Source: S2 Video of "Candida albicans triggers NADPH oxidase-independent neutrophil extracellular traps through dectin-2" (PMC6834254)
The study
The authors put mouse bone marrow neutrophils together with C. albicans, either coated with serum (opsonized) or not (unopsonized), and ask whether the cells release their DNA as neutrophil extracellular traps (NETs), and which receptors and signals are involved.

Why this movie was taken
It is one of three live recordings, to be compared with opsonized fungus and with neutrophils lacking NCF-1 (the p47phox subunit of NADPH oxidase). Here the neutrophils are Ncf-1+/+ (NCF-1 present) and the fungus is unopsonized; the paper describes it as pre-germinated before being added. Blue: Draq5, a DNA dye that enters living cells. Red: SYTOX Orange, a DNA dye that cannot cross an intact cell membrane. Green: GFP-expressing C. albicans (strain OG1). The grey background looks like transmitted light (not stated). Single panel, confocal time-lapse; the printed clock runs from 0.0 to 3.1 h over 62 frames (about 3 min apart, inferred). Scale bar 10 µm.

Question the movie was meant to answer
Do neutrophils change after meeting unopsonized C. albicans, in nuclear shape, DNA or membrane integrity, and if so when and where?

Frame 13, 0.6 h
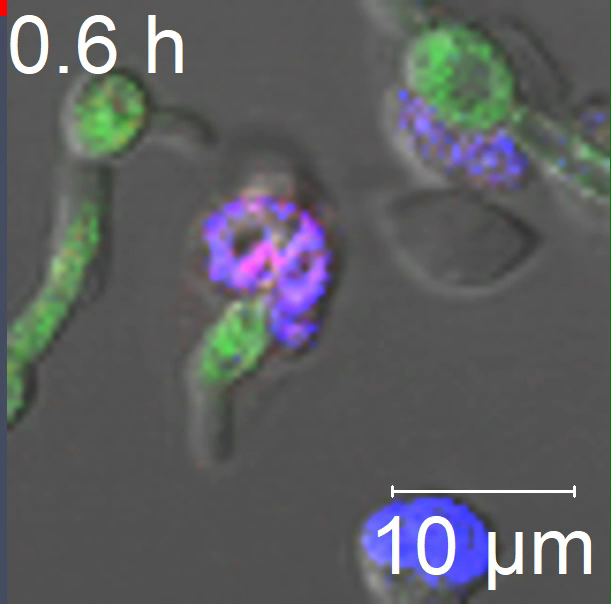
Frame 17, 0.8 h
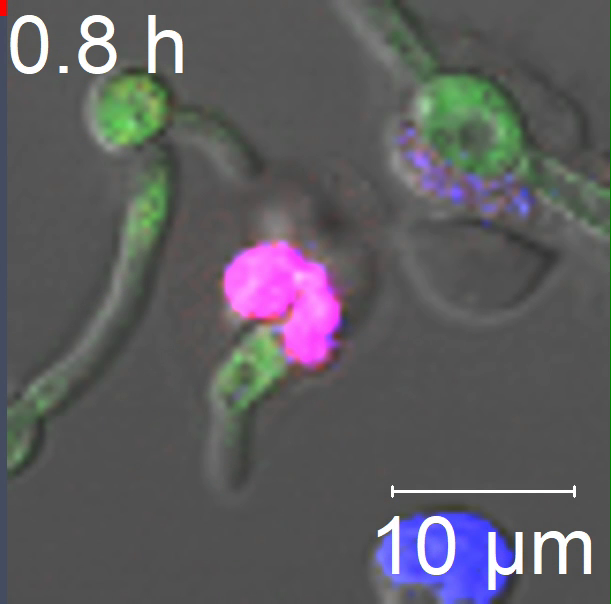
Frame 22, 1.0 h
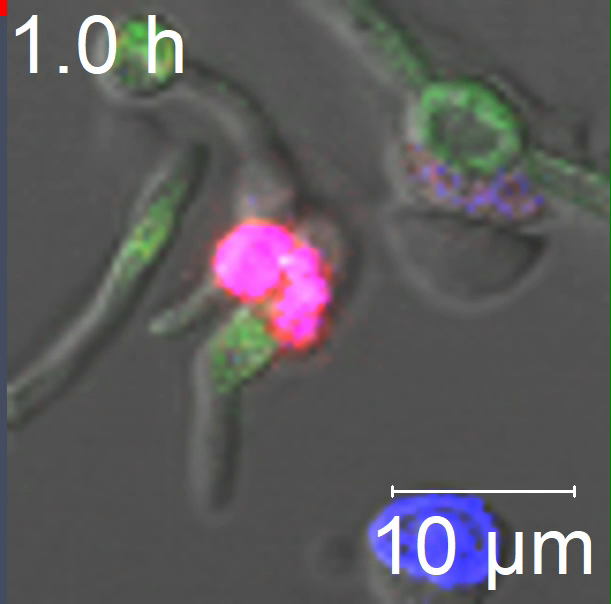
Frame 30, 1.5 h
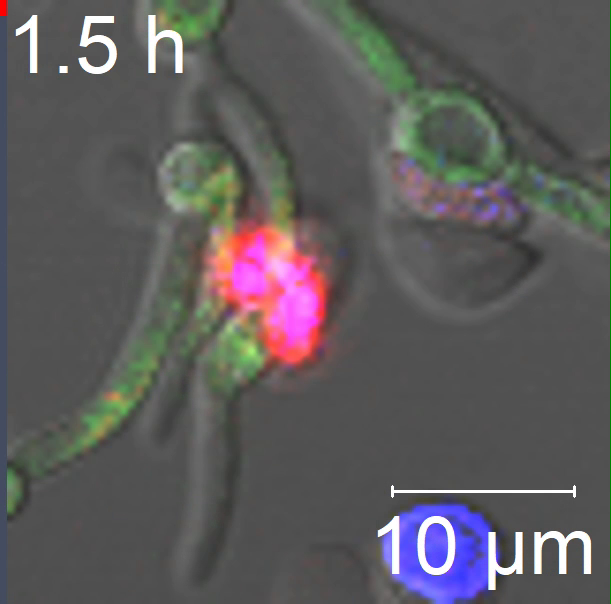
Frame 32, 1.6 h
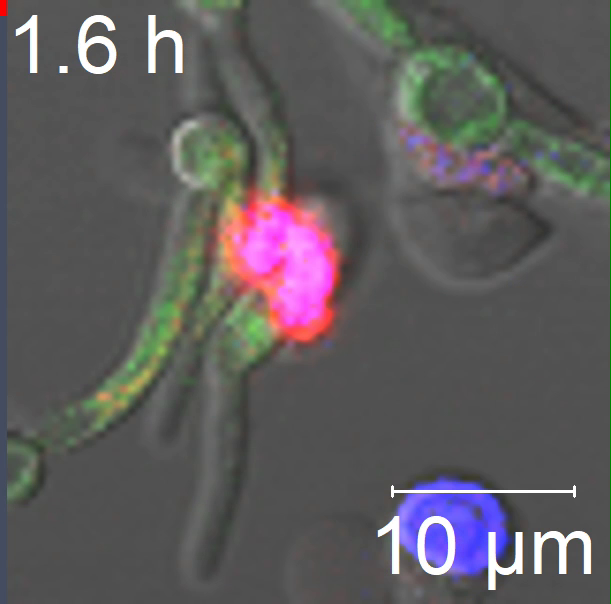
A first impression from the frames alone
Membrane failure and nuclear compaction come before slow chromatin swelling, the reverse of the classical NET order. Seen: SYTOX Orange enters an open, looped nucleus at 0.6 h. The nucleus closes into two smooth masses by 0.8 h (about 29 µm² by my earlier measurement), then swells to about 81 µm² by 3.1 h as one coherent body. Known: in PMA-stimulated human neutrophils chromatin swells first and the plasma membrane ruptures later. Inference: unopsonized Candida may trigger a lytic death in which chromatin unpacks afterwards, giving a swollen nucleus or compact NET rather than a cast-out web. The companion recording lacking NCF-1 showed similar slow swelling, so this route may not need the oxidase.

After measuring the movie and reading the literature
Neutrophil takes up dye before its nucleus swells
In three of four measurable dying mouse neutrophils across three movies, a DNA dye entered the cell before the nucleus visibly swelled, with or without serum coating of the fungus, but only one of those three could be seen clearly beforehand, and early leakiness is already described for another trigger.

Does a neutrophil loosen its chromatin and then burst, or leak first and loosen later? The first reader saw the second order here and tied it to unopsonized Candida.

What speaks against that comes first. The nucleus is mostly out of plane before 0.6 h, so earlier loosening cannot be excluded in this cell. "Compaction" is not a loss of area: between 0.6 and 0.8 h the area changes by -8 to +3% depending on the cut-off, while the outline rounds up (hull 42 to 32 µm²). In a second opsonized-movie cell rounding came before dye entry and no swelling followed. And the opsonized movie shows the same dye-first order, so it is not a mark of unopsonized fungus.

What holds: SYTOX appears at 0.6 h in a nucleus that still has open loops, and the area then grows from 30 to 82 µm² by 3.1 h, 2.7 to 3.0-fold at three cut-offs, including a late stretch at steady focus. Across the three movies, 3 of 4 dye-positive nuclei with usable area swelled after dye entry; two more could not be measured. Of the three, only the opsonized cell could be measured beforehand: 34-37 µm² as dye begins to enter, 29-37 until about 1.2 h, then above 100 with dispersal. The cell lacking NCF-1 repeats dye, closure, plateau and doubling, on one cell and one cut-off.

Seen, then, is an order of two visible events in three cells. Untested are cause and mechanism. SYTOX entry means permeability to a small dye, not rupture, whereas the classical live study scored rupture after swelling; the two orders are not strict opposites. Early permeabilization followed by slow loosening fits calcium-driven NETosis and the paper's Ca2+, PAD4 and elastase results, but plain lysis with passive swelling fits these dyes too.

The paper prints this cell in Fig 2C, with one panel out of time order, and reports lobe loss and decondensation in all three conditions. In the passages and figures I opened (Figs 1, 2, 5, 6, S2), it neither states nor plots the order; its fixed images, of other cells, suggest nuclear change by 1 h and membrane damage at 2 h. The nearest paper opened reports porous membranes within 15 min and slow DNA leakage after ionomycin. A study that ordered 13 events, Candida included, could not be read. What is left as new is a time course in three cells: a known kind of sequence in another setting.

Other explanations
(1) Chromatin was already partly loosened before dye entry. For: S2 and S3 nuclei unseen beforehand; TEM shows envelope loss at 1 h, membrane disruption at 2 h; text describes elastase moving to decondensed areas by 1 h. Against: S1 nucleus is not enlarged before dye and stays flat for about 50 min after; open loops persist at entry in S2 and S3. About 0.3 for S2.
(2) Plain lysis by the growing hypha or a toxin, with passive swelling of a naked nucleus. For: dye entry within 1-3 frames in S2 and S3, coherent body, no web by 3.1 h. Against: nothing decisive; these dyes cannot separate it from NETosis. About 0.35, overlapping the best explanation.
(3) Flattening or focus shift. For: f38-43 jumps in S2. Against: later growth at steady background focus, and repeats. About 0.1 as sole cause.
(4) Saturation glare. Against: 2.7 to 3.0-fold growth at three cut-offs. About 0.03.

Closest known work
Nearest opened: PMC5423591 (opened): live imaging with ionomycin; membranes porous to PI within 15 min, then DNA leaks out slowly, unlike PMA. Same: dye first, DNA later. Differs: ionophore, no Candida; no single-nucleus area curve in passages read. Left as new: the single-nucleus time course in 3 mouse cells with Candida.
PMC6138659 (opened): human cells; chromatin expands, then the membrane ruptures (56, 82, 116 min); three phases also with LPS and ionophore. Differs: opposite order, but it scores rupture rather than small-dye entry.
PMC10626426 (opened): candidalysin gives compact NET-like structures in human cells; same compact end state, but NADPH oxidase contributes and no such order was found in passages read.
PMC6046457 (opened): mouse neutrophils, C. albicans hyphae, nuclear expansion, argued lytic; no order found.
PMC7502743 (opened): says Thiam 2020 ordered 13 events live, in mouse and human cells, with ionomycin, LPS or C. albicans. PMC7132277 and PMC8499668 were not readable; they may already contain this order.
PMC10418979 (opened): fixed cells; spreading, lobe loss, swelling.

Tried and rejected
Net loss of nuclear area at closure in S2: not shown (-8%, -3%, +3% at three cut-offs). Specificity to unopsonized fungus: rejected by S1. SYTOX intensity as density: clipped. Draq5 area alone: falls as SYTOX rises. S2 bottom and S3 bottom cells: covered by label or cut off. S3 rows of the multi-threshold test in a check: discarded, because my window cut the drifting nucleus; S3 areas rest on one cut-off. S1 f33 is a blank white frame. S1 areas use a lower cut-off (25) than S2 (60); at higher cut-offs the S1 area dips during the colour change from blue to red (f20: 31.4/24.1/7.3), so the small S1 minimum is not evidence of compaction.

